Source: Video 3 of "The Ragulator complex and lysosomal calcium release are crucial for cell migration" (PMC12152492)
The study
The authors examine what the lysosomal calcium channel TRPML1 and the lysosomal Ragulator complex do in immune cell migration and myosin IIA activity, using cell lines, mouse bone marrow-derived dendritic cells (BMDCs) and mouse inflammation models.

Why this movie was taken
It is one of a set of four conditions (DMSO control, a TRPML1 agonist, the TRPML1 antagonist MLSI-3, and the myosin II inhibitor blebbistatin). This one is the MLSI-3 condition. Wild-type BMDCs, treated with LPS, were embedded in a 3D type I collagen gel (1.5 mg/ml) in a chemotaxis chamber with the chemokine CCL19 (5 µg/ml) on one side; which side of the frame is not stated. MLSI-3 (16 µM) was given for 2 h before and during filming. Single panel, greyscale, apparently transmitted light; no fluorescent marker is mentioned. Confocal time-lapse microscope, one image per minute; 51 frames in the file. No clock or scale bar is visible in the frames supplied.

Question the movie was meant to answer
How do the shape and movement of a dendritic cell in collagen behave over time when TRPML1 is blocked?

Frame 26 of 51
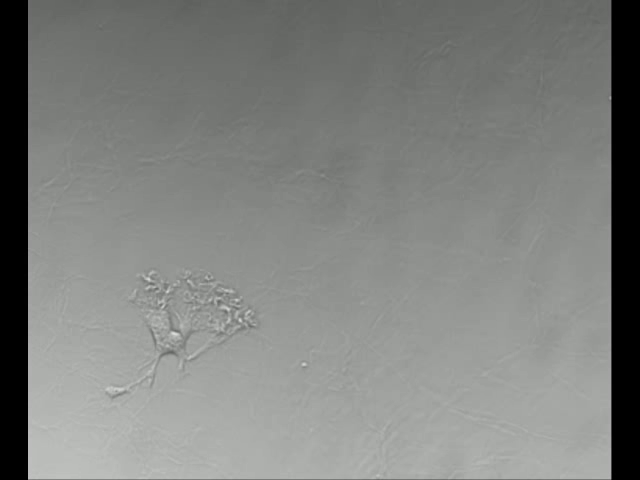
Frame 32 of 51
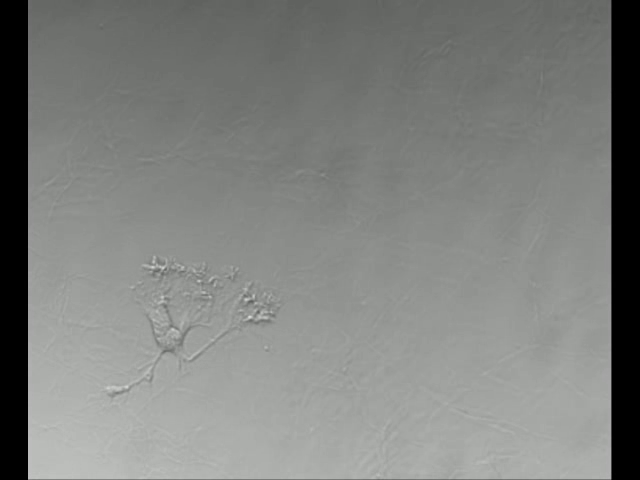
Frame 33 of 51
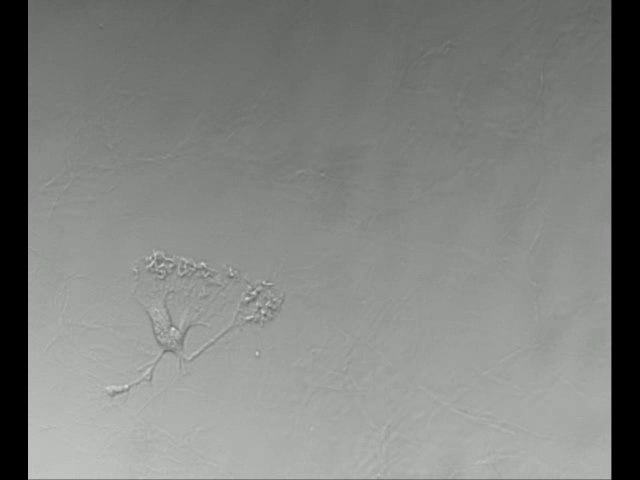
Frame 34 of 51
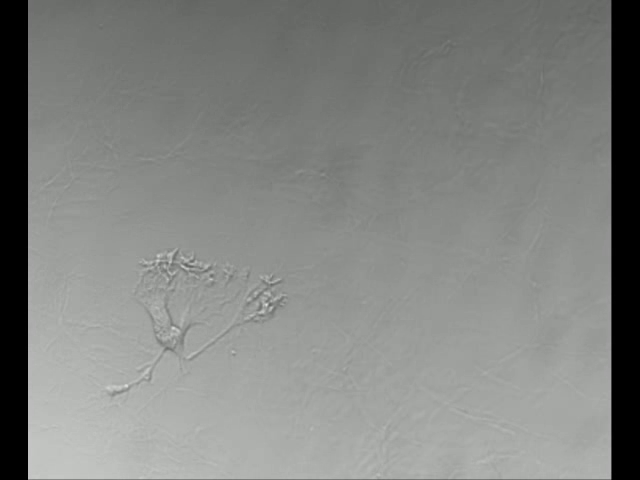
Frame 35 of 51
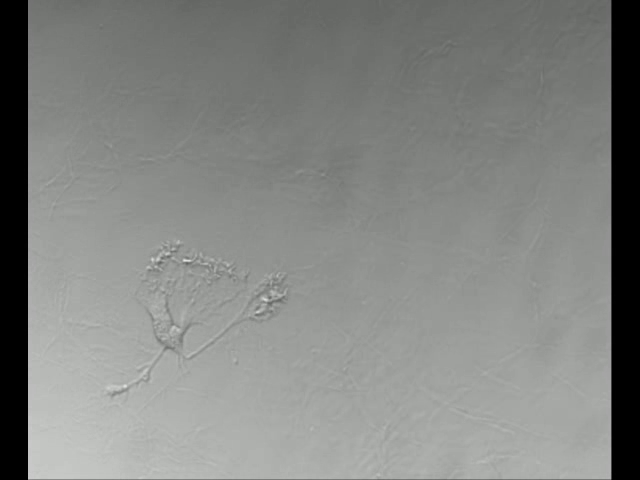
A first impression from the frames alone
A second fixed holdfast marks the site of a withdrawn flank protrusion. Seen: the spiky flank protrusion rounds into a knob (frame 22) and shrinks. From about frame 26 a sharp bend sits at almost the same spot and barely moves to frame 51, with short straight spikes still below it, while the body moves well away. The strand is straight on both sides of the bend, as expected of a tensed line turned at a fixed point. Inference: the retraction was incomplete and left a small adhesion or collagen snag that turned the flank into an arm. The cell would then be held at two or more points, and the outer arm could persist because it is held at its base, rather than only because myosin IIA is weak.

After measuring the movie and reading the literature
A thin thread may hold a side-arm's root
In one drug-treated dendritic cell the root of a side-arm stayed almost still in the collagen as the body crept off, with a thin thread running from it to a fixed foot near a withdrawn knob; a similar root in one untreated cell shows that this is not special to the drug.

What spoke against the finding comes first. A fixed arm root is not special to the drug: it appears in 1 of 2 MLSI-3 movies and 1 of 2 DMSO movies, is ambiguous in the blebbistatin movie and absent from the MLSI-1 agonist (MLSA-1) movie. In the DMSO cell the arm was lost within about eight frames although its root stayed put as the body moved about 60 px (root read by eye). So a held base is not enough to make an arm last. The tests that would prove a holdfast (collagen and adhesion labels, a 3D stack, a laser cut, counts over many cells) cannot be run on these files.

What is seen, in one cell. The outer arm meets the rear at a sharp bend. Between frames 36 and 51 the soma's rear edge moves about 47 px, with some noise. From frame 30 to 51 the bend creeps by at most about 5 px relative to nearby gel; a line fit gives less than 1 px in y. Before frame 36 the soma's rear hardly moves, so early fixity says little. The arm is straight to 0.3-0.4 px from frame 30; the cell-side strand was measurably straight only at frame 51.

The place needs correcting. The withdrawn knob of frames 22-24 was about 12-16 px below the bend, and the arm's root was already there beside it. A small foot 4-5 px from the knob's drift-corrected position is what stays in the gel, to about 1.5 px. A thread rises from it; its upper end slides about 9 px until it lies under the bend, and by frames 45-51 body strand, arm and thread form a Y. The inner arm's root also lags, with about 4 px of creep.

What is inferred. If the strands are taut, both upper ones pull upward and the thread supplies the opposing pull. A residual retraction thread is the most likely hold, about 65%; a collagen snag is the main rival. Tension, adhesion, cause and any drug effect are untested.

The source paper reports branching, and a referee suggested failed retraction; Fig 1H shows the bend unmarked. Discretely anchored, branching retraction fibres with merging three-way junctions are known (PMC11900186), as are entangled dendritic cells (PMC7265309). What is left as new is a single example in which one branch is a protrusive arm.

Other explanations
(a) Collagen snag at the bend itself, without adhesion, about 20%; may coexist with the thread. For: the bend stays near its place, and dendritic cells bend around obstacles in pillar and channel devices (PMC7265309, opened). Against: a visible foot and thread lie on the line of pull; no fibre is seen crossing the bend, but thin ones would be missed.
(b) A caged or slack process lying where the body used to be, about 8%. For: tension is not measured, and the bend's 4.6 px creep fits a loose hold as well as a tether. Against: arm straight to 0.3-0.4 px.
(c) Two strands crossing at different depths, about 5%. Against: neither thick strand runs on past the bend, and the three meet and stay together in 45-51. No stack exists to exclude it.
(d) Drift or registration artefact, under 2%: gel drift 2-3 px against about 47 px for the soma's rear.

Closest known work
Nearest: PMC11900186 (opened in passages). It states that retraction fibres are anchored at their tips and at discrete places along their length, are extensively branched at three-way junctions, and that two pulled tubes brought close coalesce into a three-tube junction. Same: foot, thread, merging, Y shape. Differs: L929 fibres about 100 nm thick and vesicle tubes.
PMC7265309 (opened in passages): dendritic cells with impaired microtubule/Lfc control fail to retract side protrusions, have defective adhesion resolution, entangle and fragment, including in collagen with CCL19. Same: cell type, setting, competing arms. Differs: perturbation; no tracked bend or residual foot in the passages read.
PMC4848558 (opened in passages): cites highly branched RhoA/B-null macrophages; ROCK-inhibited monocytes stick in dense collagen.
Seen as abstracts only: PMC13503823 (VPS34-PIKfyve-TRPML1-myosin II in T cells), PMC8487646 (Rab7b, lysosomes and myosin II in dendritic cells).
Left as new: only one example, in one dendritic cell, in which one branch of such a junction is a ruffling protrusive arm rather than a thin fibre.

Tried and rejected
Patch phase correlation gave zero sideways shift and region-dependent vertical drift of up to 8 px in the lower-left patch, which includes the cell's tail; replaced by local templates. An energy-peak soma tracker jumped and was discarded; the soma's rear edge was used, itself noisy. Foot templates at 24 and 27 mis-tracked. Cell-side strand fits before 51 failed, so no bend-angle time course is claimed. 'Bend and withdrawn knob are the same spot' rejected. 'A fixed root is enough for persistence' came out against in V6. 'Specific to MLSI-3' not supported: 1 of 2 MLSI-3 and 1 of 2 DMSO movies.

